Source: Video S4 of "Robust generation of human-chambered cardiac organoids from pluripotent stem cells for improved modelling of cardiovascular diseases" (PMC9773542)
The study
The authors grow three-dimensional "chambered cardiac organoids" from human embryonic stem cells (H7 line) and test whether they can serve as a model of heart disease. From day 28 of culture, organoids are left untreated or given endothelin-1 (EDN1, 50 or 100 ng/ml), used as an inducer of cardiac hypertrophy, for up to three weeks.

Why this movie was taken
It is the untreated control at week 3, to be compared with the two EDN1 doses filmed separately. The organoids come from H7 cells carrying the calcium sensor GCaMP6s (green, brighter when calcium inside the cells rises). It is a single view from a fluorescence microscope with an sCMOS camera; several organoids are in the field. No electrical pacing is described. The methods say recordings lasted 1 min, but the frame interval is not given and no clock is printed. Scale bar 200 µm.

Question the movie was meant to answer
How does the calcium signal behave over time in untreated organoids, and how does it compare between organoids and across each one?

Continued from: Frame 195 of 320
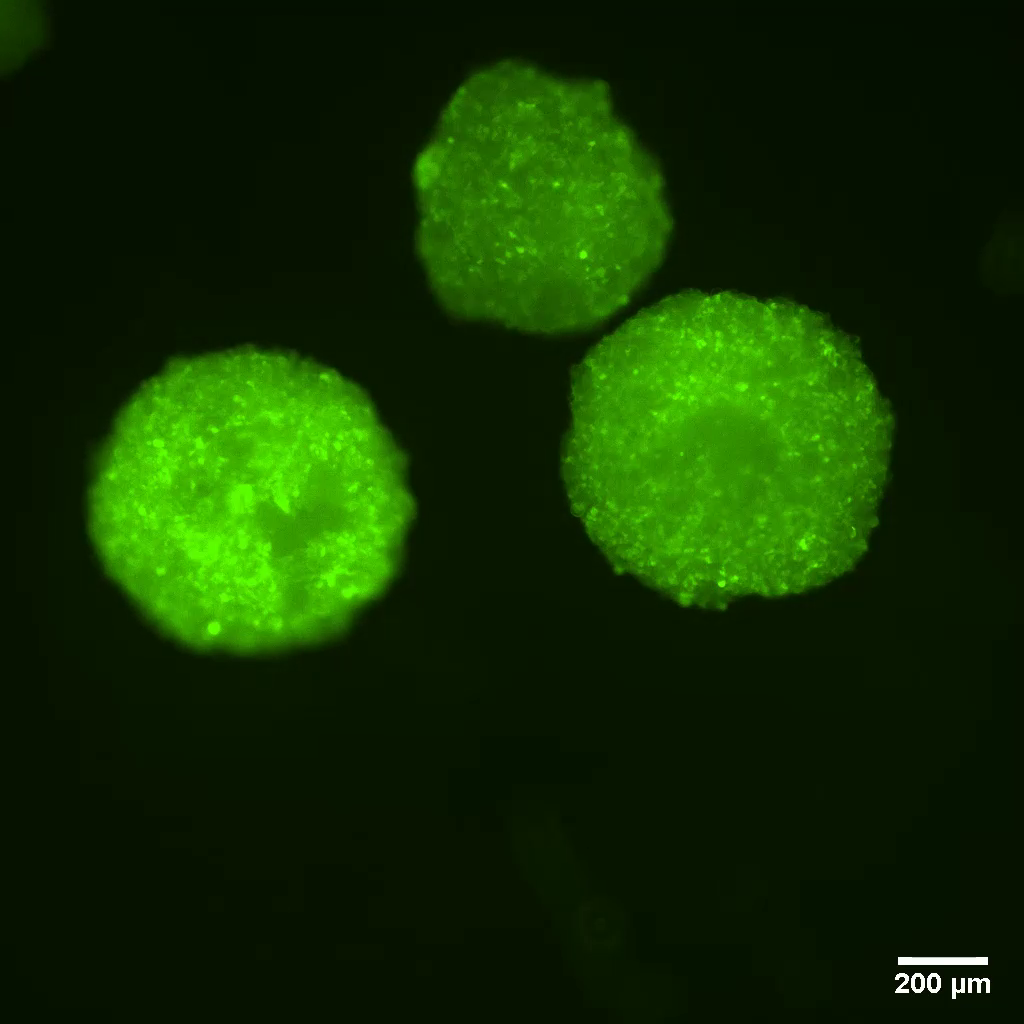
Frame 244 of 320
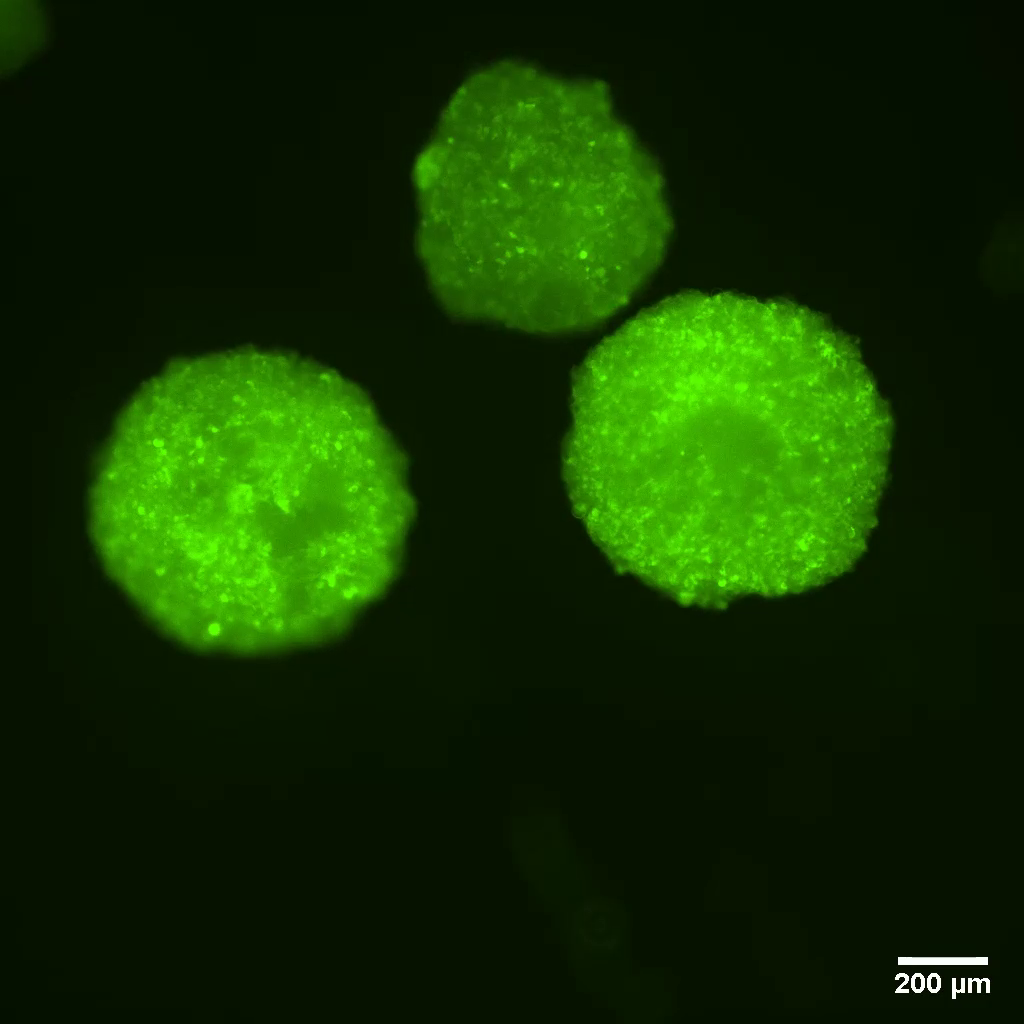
Each organoid still fires from its own pacemaker, and the larger neighbour has slowed. Its transients start near frames 198, 212, 229 and 243, with intervals of 14, 14, 17 and 14 instead of 11. With more time between beats, GCaMP6s falls to lower troughs and its peaks also sink somewhat, as expected when less signal is carried over from beat to beat; the rise itself is not smaller. Slower or intermittently failing pacemaker firing is a likely cause.

The small organoid keeps its pace, firing near 201 and 226, about 24 to 25 frames apart. The first follows its neighbour, but the second comes while that neighbour is near its dimmest, about 3 frames before it fires. The neighbour fires again near 243 while the small organoid keeps relaxing, so it does not need the small one's beat as a trigger. This second reversal strengthens the case for separate pacemakers, without excluding weak interaction.

The isolated organoid's upstrokes are about 15 to 16 frames apart. If the 320 frames span the stated minute, the three cycles now last roughly 2.7, 2.9 and 4.6 s. The small organoid is again brightest on its flank, yet that flank rises by about the same proportion as the rest, favouring a local difference in tissue or sensor over an excitation entry site.

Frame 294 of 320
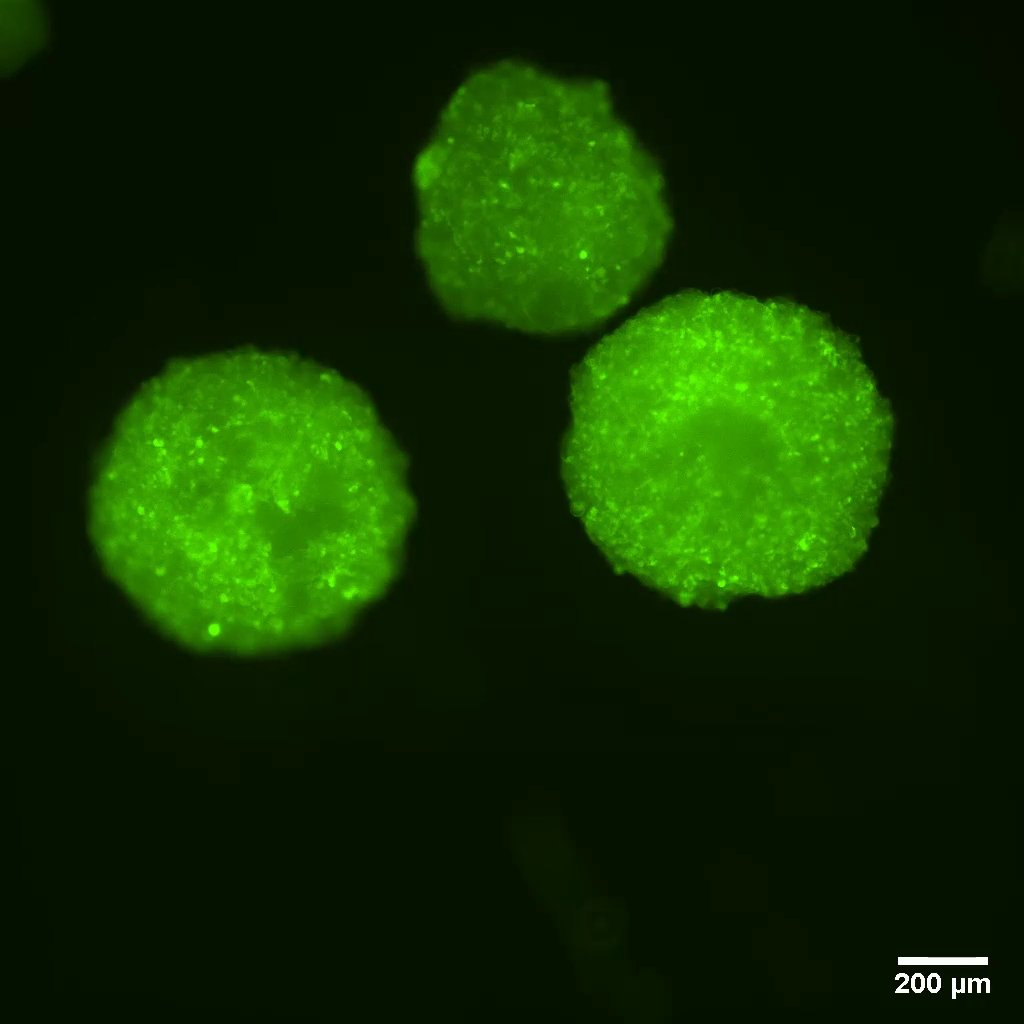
The larger neighbour now beats irregularly, while the small and isolated organoids keep their rhythms. Its transients start near frames 260, 271 and 286, with intervals of about 17, 11 and 14 to 15 frames, so it is varying from beat to beat rather than settling at one slower rate. After the longest wait its GCaMP6s starts from a low level and peaks lower; after the short one it starts higher and peaks higher, again the mark of incomplete clearance or slow sensor decay. Variable pacemaker depolarisation or beats that fail to get through would both fit.

The small organoid fires near 250 and 275, a cycle of about 25. The first beat comes in the middle of its neighbour's cycle and the second about 4 frames after that neighbour's beat. Keeping its pace while the delay changes so much further weakens stable capture.

The isolated organoid, with beats about 16 frames apart, now and then comes close to the larger neighbour's timing. Their similar timing across a gap probably reflects coincidence. Strong peaks and recurring regional patterns still show no obvious rundown.

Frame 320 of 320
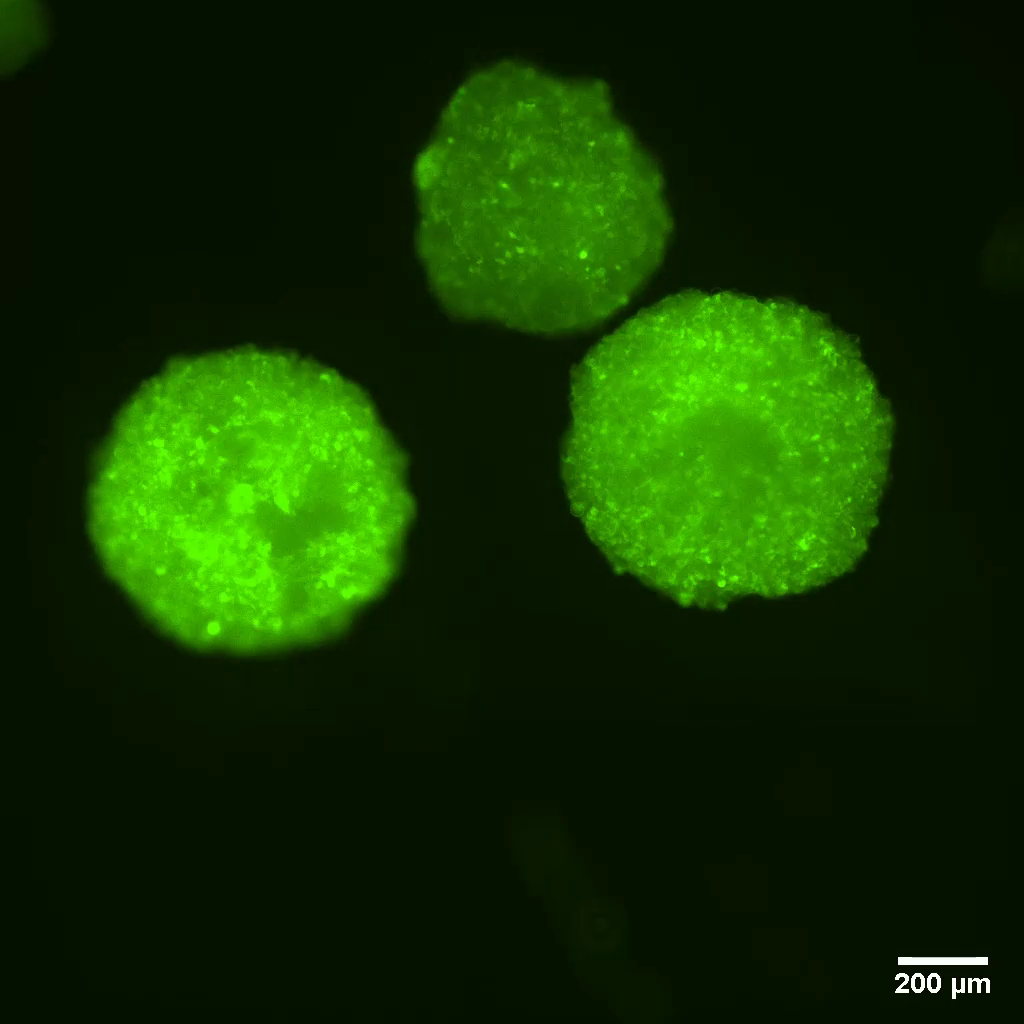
The untreated organoids end as they began, each beating spontaneously at its own pace, with the larger neighbour still irregular. It fires near frame 297, about 11 frames after its last onset, then only near 312, about 15 later. Fluctuating pacemaker depolarisation, failed beats or variable calcium cycling could each explain this.

The small organoid fires near 300, about 25 frames after its last onset, again just behind its neighbour, then relaxes through that neighbour's next beat. Its timing has not followed the neighbour's irregularity, so weak coupling is possible but nothing here requires it. The isolated organoid peaks near 303 and 318 and is still bright at 320, a cycle of about 15.

Throughout, calcium rises organoid-wide without a resolvable wavefront, over fixed regional differences and with no obvious rundown. The fourth organoid, only partly in the field, also pulses on its own cycle of about 13 frames. Since untreated organoids already vary this much in rate, EDN1 effects would need testing across many organoids, and raw GCaMP6s brightness cannot be read as absolute calcium.

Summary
Each untreated organoid behaves as an independently paced unit of heart tissue. Spontaneous depolarisation probably opens calcium channels and triggers store release, and gap junctions presumably spread excitation. GCaMP6s therefore rises organoid-wide within about five frames, then falls more slowly as calcium is cleared and the sensor decays.

The small organoid fires 13 transients, with onsets from about frame 6 to frame 300 and intervals lengthening only from about 24 to 25 frames. The isolated organoid cycles every 15 to 17 frames, and a fourth, only partly in the field, about every 13. The larger neighbour fires about every 11 frames until frame 131, with one pause of 14, then becomes slower and irregular: later intervals run from 11 to 17 frames and average 14. If 320 frames span one minute, the cycles are roughly 4.6, 3.0, 2.5 and 2.1 to 3.2 s.

The close pair often fires in sequence, but the delay drifts and the order reverses near frames 128 and 226. The small organoid keeps its interval throughout, so the larger one causes this shifting and stable capture is unlikely. Transients persist without obvious rundown: when the larger organoid slows, its peaks drop but its rise from trough grows, and both reverse when it speeds up.

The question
The movie answers the question partly. It clearly shows that untreated organoids produce repeated, spontaneous calcium transients, and that rate and regularity differ between organoids.

Across each organoid, tissue rises nearly together, with fixed bright and dim regions. Averaged over many beats, timing differs by no more than about half a frame across an organoid, so conduction is too fast to resolve here. Brighter regions rise by nearly the same proportion as the rest, so much of the pattern is probably tissue thickness, depth or sensor level.

The movie does not give absolute calcium, true conduction speed or confirmed beat rates, and the brightest tissue touches the display ceiling. It cannot show an EDN1 effect, and four organoids are too few to define the control range.

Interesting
The slowest organoid is the most regular, whereas the larger, usually fastest one varies most. Its intervals fall into three separate groups, near 11, 14 and 17 frames, rather than spreading evenly. This could mean that a faster hidden pacemaker drives the tissue only on some of its cycles, but that is a guess. Beat rate variability is known in human stem-cell-derived cardiomyocytes (PMC6773847). I am confident of the difference and the grouping, but not the cause. Long voltage and calcium recordings, with If block by ivabradine or low-dose ryanodine, could test it. Separating the close pair would test weak coupling.

The small organoid's signal decays through most of its cycle, and the larger organoid often fires again from a high level; the longer it waits, the lower its trough. This could mean slow, immature calcium clearance, but GCaMP6s contributes, since calcium leaves it at only about 1 to 5 per second at 20 °C (PMC5138832). I am confident of the incomplete decay and unsure of its source. A faster ratiometric dye, caffeine pulses and SERCA inhibition could test it.

The isolated organoid keeps a dark patch about 0.14 mm across, which brightens less than its surround but by a similar proportion. It may be a cavity, non-muscle tissue or poorly expressing cells seen through scattered light from beating tissue. A bright spot near the organoid's margin seems steady, but it is at the display ceiling, so it may or may not follow the beat. I am confident they persist, but not of their identity. Light-sheet imaging, then troponin, connexin-43 and viability staining, could resolve this.

